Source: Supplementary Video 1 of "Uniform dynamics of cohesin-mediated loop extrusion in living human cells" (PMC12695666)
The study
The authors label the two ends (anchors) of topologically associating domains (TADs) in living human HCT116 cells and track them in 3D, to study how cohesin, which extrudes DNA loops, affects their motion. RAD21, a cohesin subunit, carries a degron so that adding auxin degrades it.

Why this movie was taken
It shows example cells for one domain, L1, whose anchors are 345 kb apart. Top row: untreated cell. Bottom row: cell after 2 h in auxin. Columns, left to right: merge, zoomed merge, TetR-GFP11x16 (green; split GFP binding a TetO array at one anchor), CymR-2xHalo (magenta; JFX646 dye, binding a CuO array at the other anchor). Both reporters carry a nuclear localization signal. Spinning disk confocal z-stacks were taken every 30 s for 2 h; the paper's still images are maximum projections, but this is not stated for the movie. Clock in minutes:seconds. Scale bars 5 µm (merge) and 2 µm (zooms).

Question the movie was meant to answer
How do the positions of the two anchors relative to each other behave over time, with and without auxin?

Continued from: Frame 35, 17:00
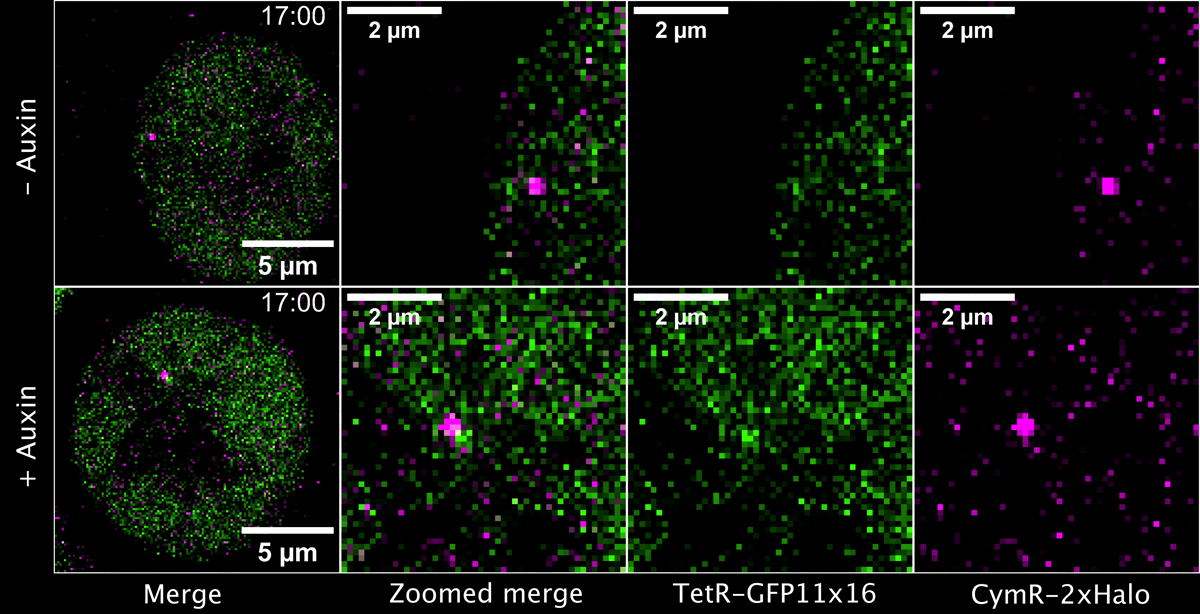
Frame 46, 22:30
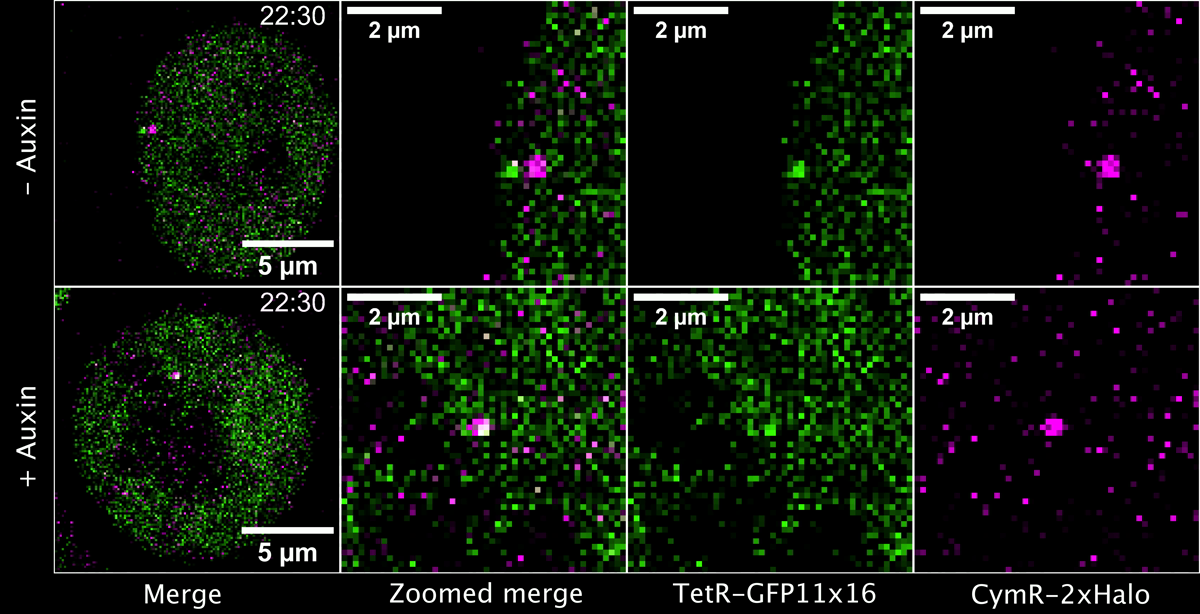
In the untreated cell, the two anchors of L1 settle into a wider spacing despite the absence of auxin. TetR recurs as a spot at the nuclear edge with CymR on its inner side, on average about 0.5 µm away and ranging from 0.4 to 0.6 µm, although TetR is faint at 20:00. The intervening chromatin has probably relaxed, through release of cohesin or thermal fluctuation alone; attachment of the TetR side to the nuclear periphery might contribute.

In the auxin cell, the anchors are mostly near-coincident, within about 0.2 µm at 17:30–20:00. They separate to roughly 0.4 µm at 21:00–21:30, when CymR is weak, and overlap again at 22:30. TetR is indistinct at 20:30. The close state entered at 13:30 has thus lasted six to seven minutes, with a brief opening at 17:00. In mouse stem cells, engineered anchors 150 kb apart still spend part of their time in contact after RAD21 is degraded (PMC9729113), so repeated encounters on a flexible fibre are a reasonable reading. A transient residual-cohesin loop remains possible, and unseen depth could hide separation.

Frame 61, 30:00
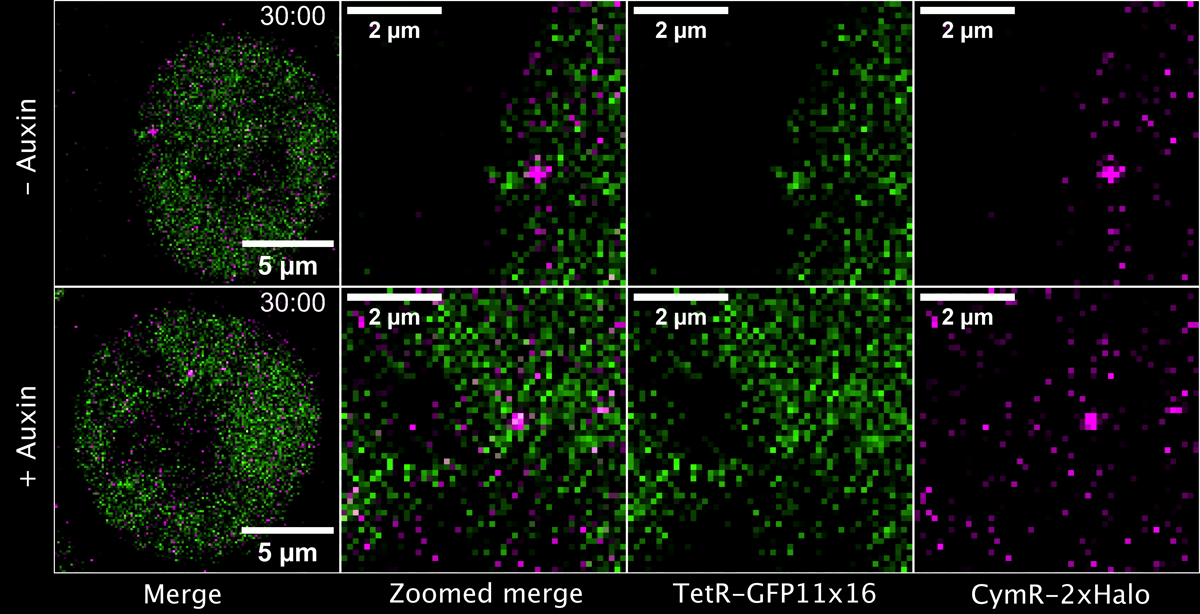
In the auxin cell, the near-coincident L1 anchors open up again. TetR and CymR lie about 0.2–0.25 µm apart through 25:00, then form side-by-side foci about 0.4 µm apart at 27:00–27:30 and 0.5 µm at 29:00. The long close phase was therefore reversible, as passive encounters on a flexible fibre would be, although the end of a short-lived residual-cohesin loop remains possible. By 30:00 CymR has travelled about 0.7 µm from its 22:30 position. The nucleus turns by about 6° in the same interval, which would carry a locus this far from its centre by about 0.4 µm, so much of this travel is nuclear rotation rather than local motion. TetR has no distinct focus at 30:00; its best candidate would put the gap near 0.6 µm.

In the untreated cell, the anchors keep their wider spacing at the nuclear edge, about 0.45–0.55 µm when readable and perhaps 0.6 µm at 30:00, where TetR is diffuse. TetR is indistinct at 25:00–26:00, but its return argues against permanent loss from the array. Nothing indicates sustained reeling in.

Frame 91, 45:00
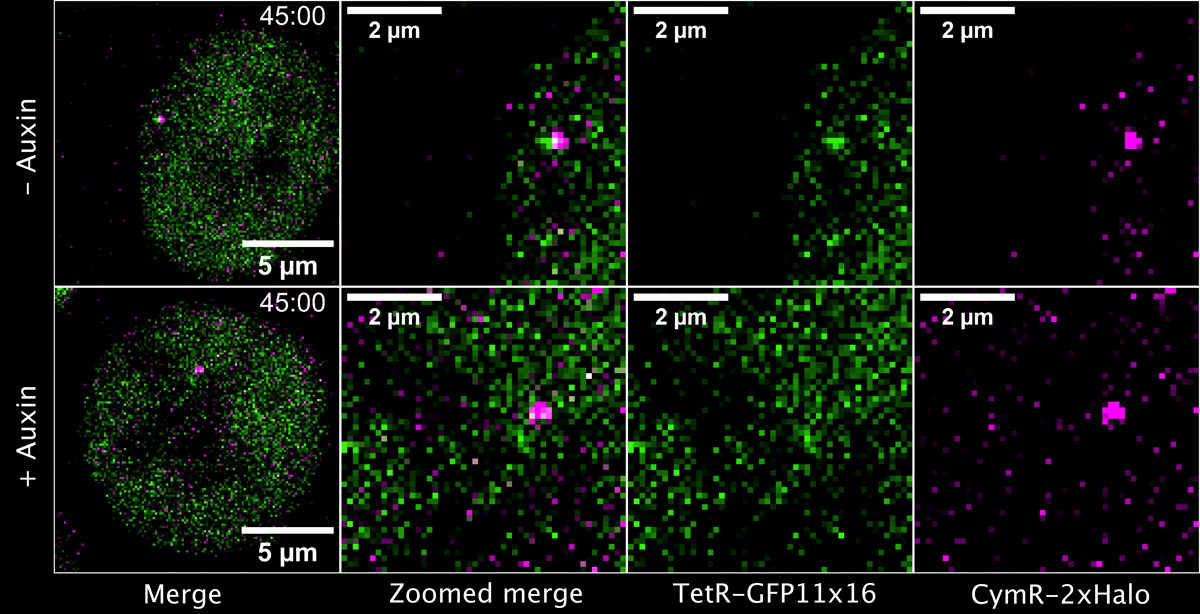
In the untreated cell, the wider spacing of the L1 anchors is reversed. Their gap, about 0.45–0.5 µm around 34:00, is 0.35–0.4 µm through 42:00 and about 0.2 µm by 45:00, where TetR overlaps CymR. The approach therefore takes about ten minutes, with fluctuation on top of it. Cohesin could have extruded the linking chromatin at this pace, but thermal motion could also have closed the gap, and it is unclear whether the closeness will last.

In the auxin cell, the anchors stay about 0.3–0.45 µm apart until 37:00 and then open further. TetR is faint in many single time points, but it recurs on the same side of CymR when neighbouring ones are combined, about 0.6 µm away at 38:00–39:30 and roughly 0.7 µm at 40:00–42:00, with single readings up to 0.85 µm. It is still about 0.6 µm away at 45:00. This is the widest sustained spacing of this pair so far, as weaker cohesin constraint would allow. The contrast fits expectation, but it reverses the earlier ranking of these same two cells.

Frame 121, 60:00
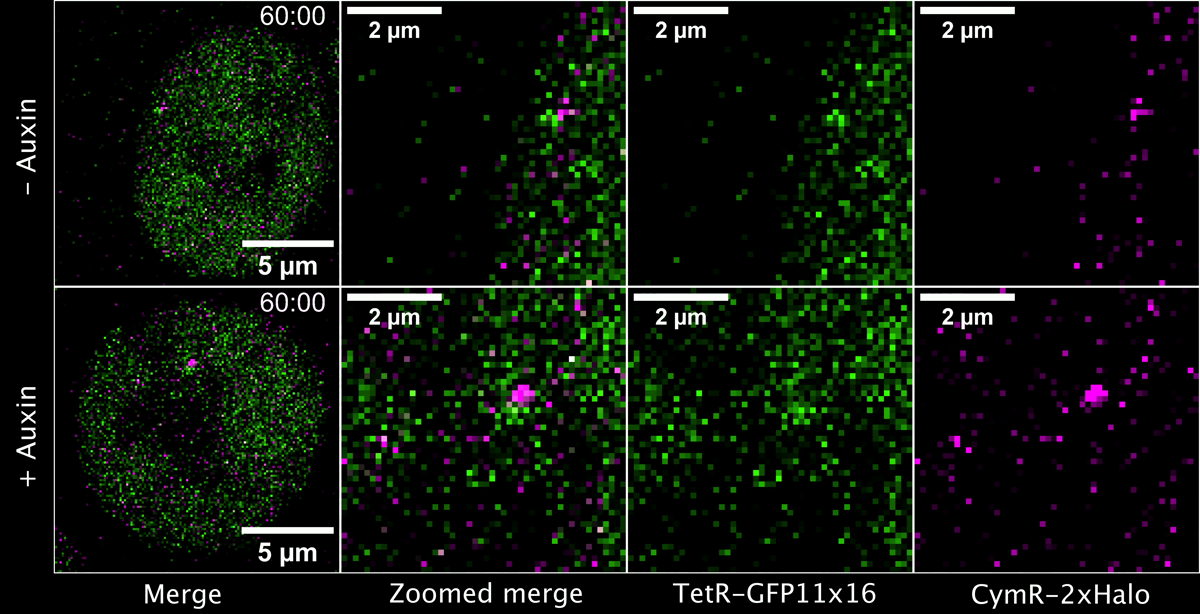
In the auxin cell, the wide spacing of the L1 anchors narrows and then widens again. TetR is a small or diffuse focus in single time points, but it stays on the same side of CymR, about 0.5–0.6 µm away at 45:00–52:00 and 0.35–0.4 µm at 52:30–54:30. It then lies about 0.5–0.6 µm away at 55:00–59:30, though with more uncertainty. The approach is therefore partial and reversible, which a slow thermal excursion of the linking chromatin explains without steady reeling in; the movie does not show whether residual cohesin took part. The nucleus turns by about 8° over these fifteen minutes, carrying both anchors along.

In the untreated cell, the closeness at 45:00 neither holds nor gives way to the earlier wide state: the gap is about 0.2 µm up to 47:00, 0.3–0.4 µm for most of the following ten minutes, and about 0.25 µm at 57:30–60:00. The pair therefore fluctuates rather than staying in a tight loop. Weakening CymR, probably from bleaching or depth, makes its latest position less certain. The two cells' spacings again overlap.

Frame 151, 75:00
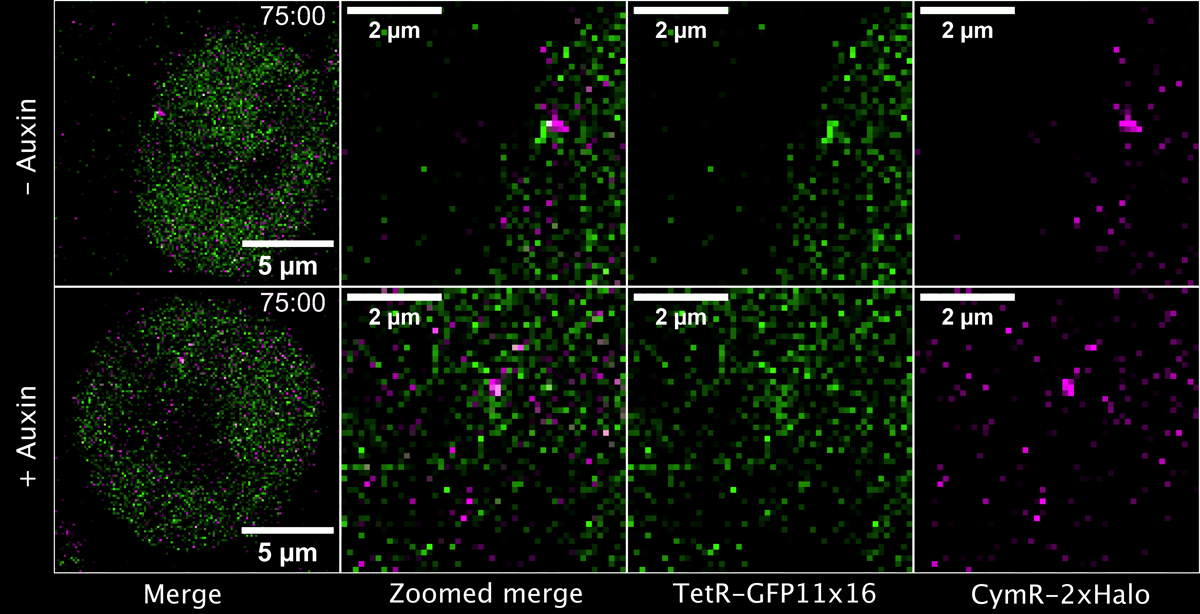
In the untreated cell, the two anchors of L1 remain flexible neighbours at the nuclear edge and keep exploring the same short range. TetR and CymR lie about 0.3-0.45 µm apart through 67:30, overlap at roughly 0.2-0.25 µm at 70:00, reopen to about 0.3 µm at 72:30 and stand 0.25 µm apart at 75:00, with TetR still on the outer side of CymR. CymR is only a few pixels at 65:00, but its return at 75:00 means that its recent weakness was partly depth or photon noise, not bleaching alone. Nothing suggests steady reeling in or a lasting loop.

In the auxin cell, the anchors remain separate neighbours, although neither is easy to see. TetR rarely stands out at a single time point, probably because bleaching leaves the array little brighter than free reporter. Combining several minutes around CymR still shows a TetR focus on its usual side, about 0.4 µm away at 60:00–64:30, perhaps 0.25 µm at 65:00–67:00, and 0.5–0.6 µm by 70:00–74:30. The isolated pale pixels on CymR at 67:30 and 75:00 therefore do not show contact. The nucleus reverses its earlier turn, by about 7°, and this carries CymR along, so its wandering needs no local motion of the chromatin.

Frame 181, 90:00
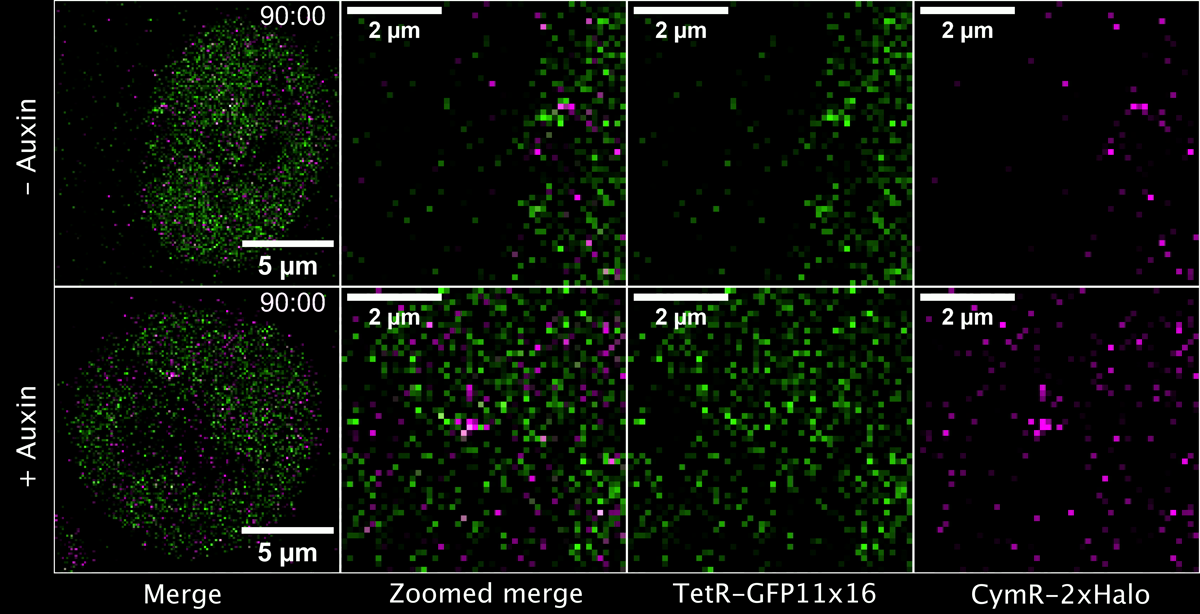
In the untreated cell, the two L1 anchors meet and part again at the nuclear edge. TetR and CymR overlap within about 0.2 µm at 77:30, and probably at 82:30, although CymR is then very faint. They become distinct neighbours about 0.4 µm apart at 85:00, and lie roughly 0.3 µm apart at 90:00, where TetR is diffuse. The pair has shown this range throughout, so thermal motion of the linking chromatin is sufficient; a short-lived cohesin loop remains possible.

In the auxin cell, the nucleus turns back by about 9° and carries the locus with it. CymR travels almost 1 µm while the nuclear outline moves little, but the reporter-poor regions turn too, and their rotation accounts for most of the movement, leaving about 0.2 µm for local motion. CymR stays about 4.1–4.2 µm from the nuclear centre, so the locus circles with the nucleus instead of migrating inward. TetR is seldom distinct at a single time point, but combined time points place it about 0.3–0.5 µm from CymR throughout, on the same side. Its anchor thus travels along, and the pair neither meets for long nor opens to its widest spacing.

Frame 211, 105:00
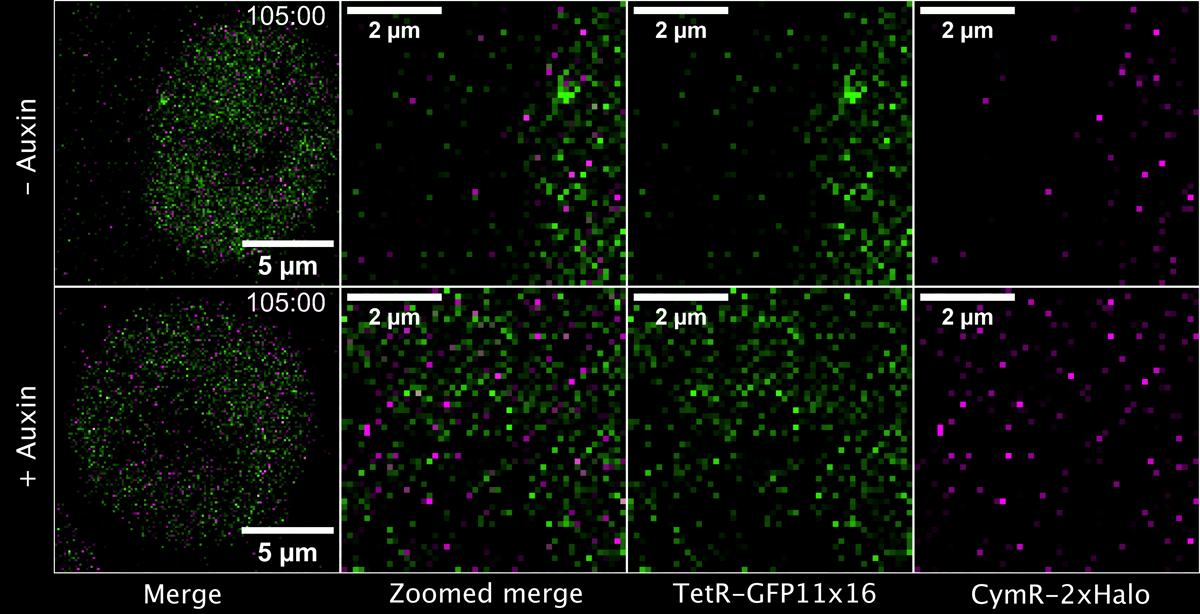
In the untreated cell, the two L1 anchors still meet repeatedly at the nuclear edge, while the CymR-marked one drops in and out of detection. TetR and CymR lie about 0.2-0.35 µm apart at 90:00–93:00, average roughly 0.15-0.2 µm at 95:00–99:30, and about 0.3 µm at 100:00–104:30. At 100:00 and 105:00 only TetR forms a clear focus, but CymR returns at 101:00 and 104:30, which favours low photon counts or depth over lasting loss from the array. TetR stays bound at its own array while that anchor slides about 0.5 µm along with the nucleus, mostly through nuclear drift. The readable times extend the earlier short-range fluctuation, without showing a held loop.

In the auxin cell, both anchors fade out during the interval. CymR is rarely clear at a single time point, but combined time points keep it within about 0.4 µm of its 90:00 position until about 104:00, with a TetR focus 0.25–0.3 µm away until roughly 100:00. The anchors were therefore still close neighbours when they were last readable. After that, no recurring focus remains. This loss reflects exhausted reporter contrast and cannot reveal how cohesin loss affects spacing.

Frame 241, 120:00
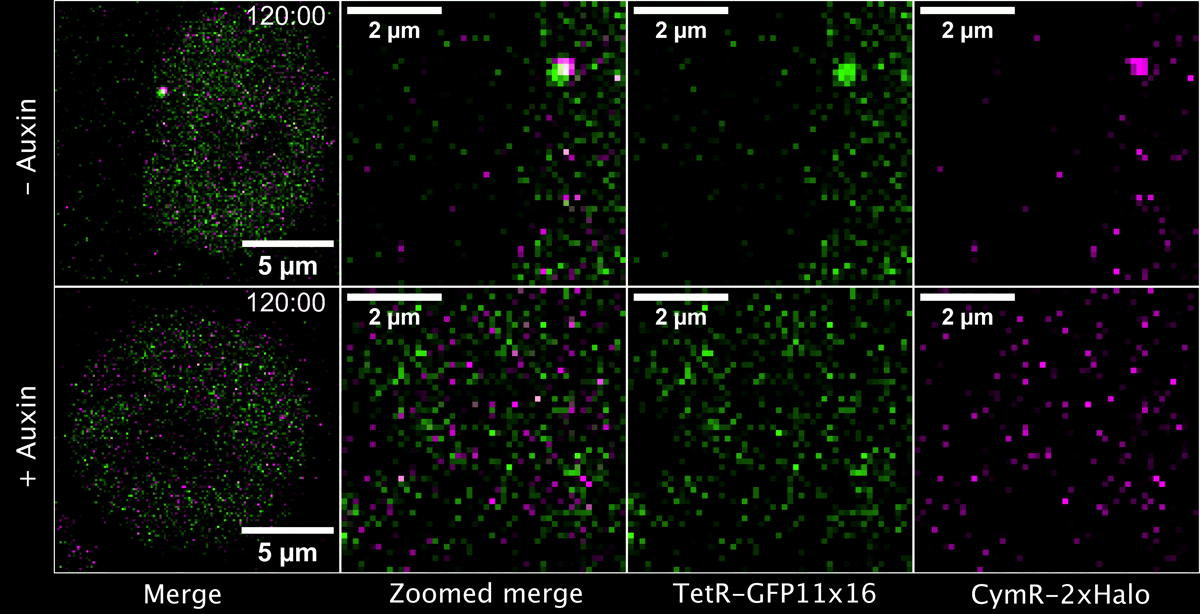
In the untreated cell, the two anchors of L1 draw close again at the nuclear edge and stay close to the end. CymR, barely detected at 107:30, regathers from 108:00; it lies about 0.3 µm from TetR at 110:00, mostly 0.2–0.25 µm away from 111:00 to 118:00, and about 0.15 µm away at 119:00–120:00. CymR also brightens several-fold over these minutes, so its array remains occupied and depth probably contributed to its earlier fading, rather than bleaching alone. A cohesin loop could hold the anchors for these minutes, but this pair has approached and reopened throughout, so thermal motion remains sufficient.

In the auxin cell, neither anchor forms a recurring focus, so their final spacing is unknown.

Over two hours, the untreated pair fluctuated between about 0.15 and 0.6 µm. The auxin pair ranged from near-coincidence to about 0.7–0.8 µm during the first 100 minutes. Its wider excursions suit weaker cohesin constraint, but its TetR positions are also noisier, the ranges overlap and the late data are missing, so two cells cannot support that conclusion.

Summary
A 345 kb chromatin fibre tethers the two L1 anchors. Thermal motion constantly changes their spacing. From other work, cohesin can reel anchors together and hold them until it is released, after about 22 min on average in mouse stem cells (PMC5446243).

In the untreated cell, TetR and CymR stayed neighbours at the nuclear edge. Their projected gap was 0.2–0.4 µm at first, about 0.5 µm around 17:00–30:00, and 0.2 µm by 45:00. It then moved mostly between 0.2 and 0.4 µm, with close overlap at 120:00.

In the auxin cell, the gap fell from 0.6–0.7 µm to about 0.35 µm by 03:30. The anchors nearly coincided at 13:30–20:00, with a brief opening at 17:00. They reopened by 29:00, were widest (about 0.7 µm) near 40:00, and then stayed mostly between 0.25 and 0.6 µm. After 60:00 TetR can be placed only by combining several minutes; both anchors were lost by about 105:00. Both nuclei drifted and turned, which moved the anchors together without changing their gap.

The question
The movie answers this partly. Without auxin, the anchors fluctuate over a short range and approach reversibly (02:30, 45:00, 120:00). With auxin, they still come together (13:30–20:00) and separate again (29:00, 40:00). Proximity is therefore dynamic in both cells and recurs after auxin treatment. Which pair is wider changes with time: the untreated pair around 20:00, the auxin pair for most of 38:00–90:00. The movie does not show that cohesin loss changes spacing: the ranges overlap, there is one cell per condition, RAD21 loss is not shown, depth is not visible, and the auxin positions are about twice as noisy. In engineered mouse loci 150 kb apart, RAD21 loss did increase spacing and its variability, measured over hundreds of cells (PMC9729113). Loops cannot be distinguished from chance encounters here.

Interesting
The untreated locus stays at the nuclear edge for two hours, usually with its TetR anchor outermost, while the nucleus drifts by more than 2 µm and turns. The persistence is clear; tethering to the lamina is a guess. Lamin labelling, lamina-contact mapping (DamID) and many more cells would test it.

The auxin-treated nucleus turns by about 35° during the first 55 minutes and then back by about 20° by 95:00. The locus follows, staying about 4 µm from the nuclear centre after the first few minutes, so its almost 1 µm shift between 77:30 and 90:00 is mostly rotation, with about 0.2 µm left for local motion. I am confident of the turning, but not of its cause; cytoskeletal forces on the nucleus are a guess. Imaging the nucleus with labelled actin or microtubules, with untreated controls, would test this and any link to cohesin.

In the untreated cell, CymR brightens several-fold between about 105:00 and 120:00 after long fading. Depth or photon noise may explain it; exchange of bleached bound reporter for fresh molecules is a weaker guess. Photobleaching the array and measuring recovery, with 3D intensity tracking, would test this.

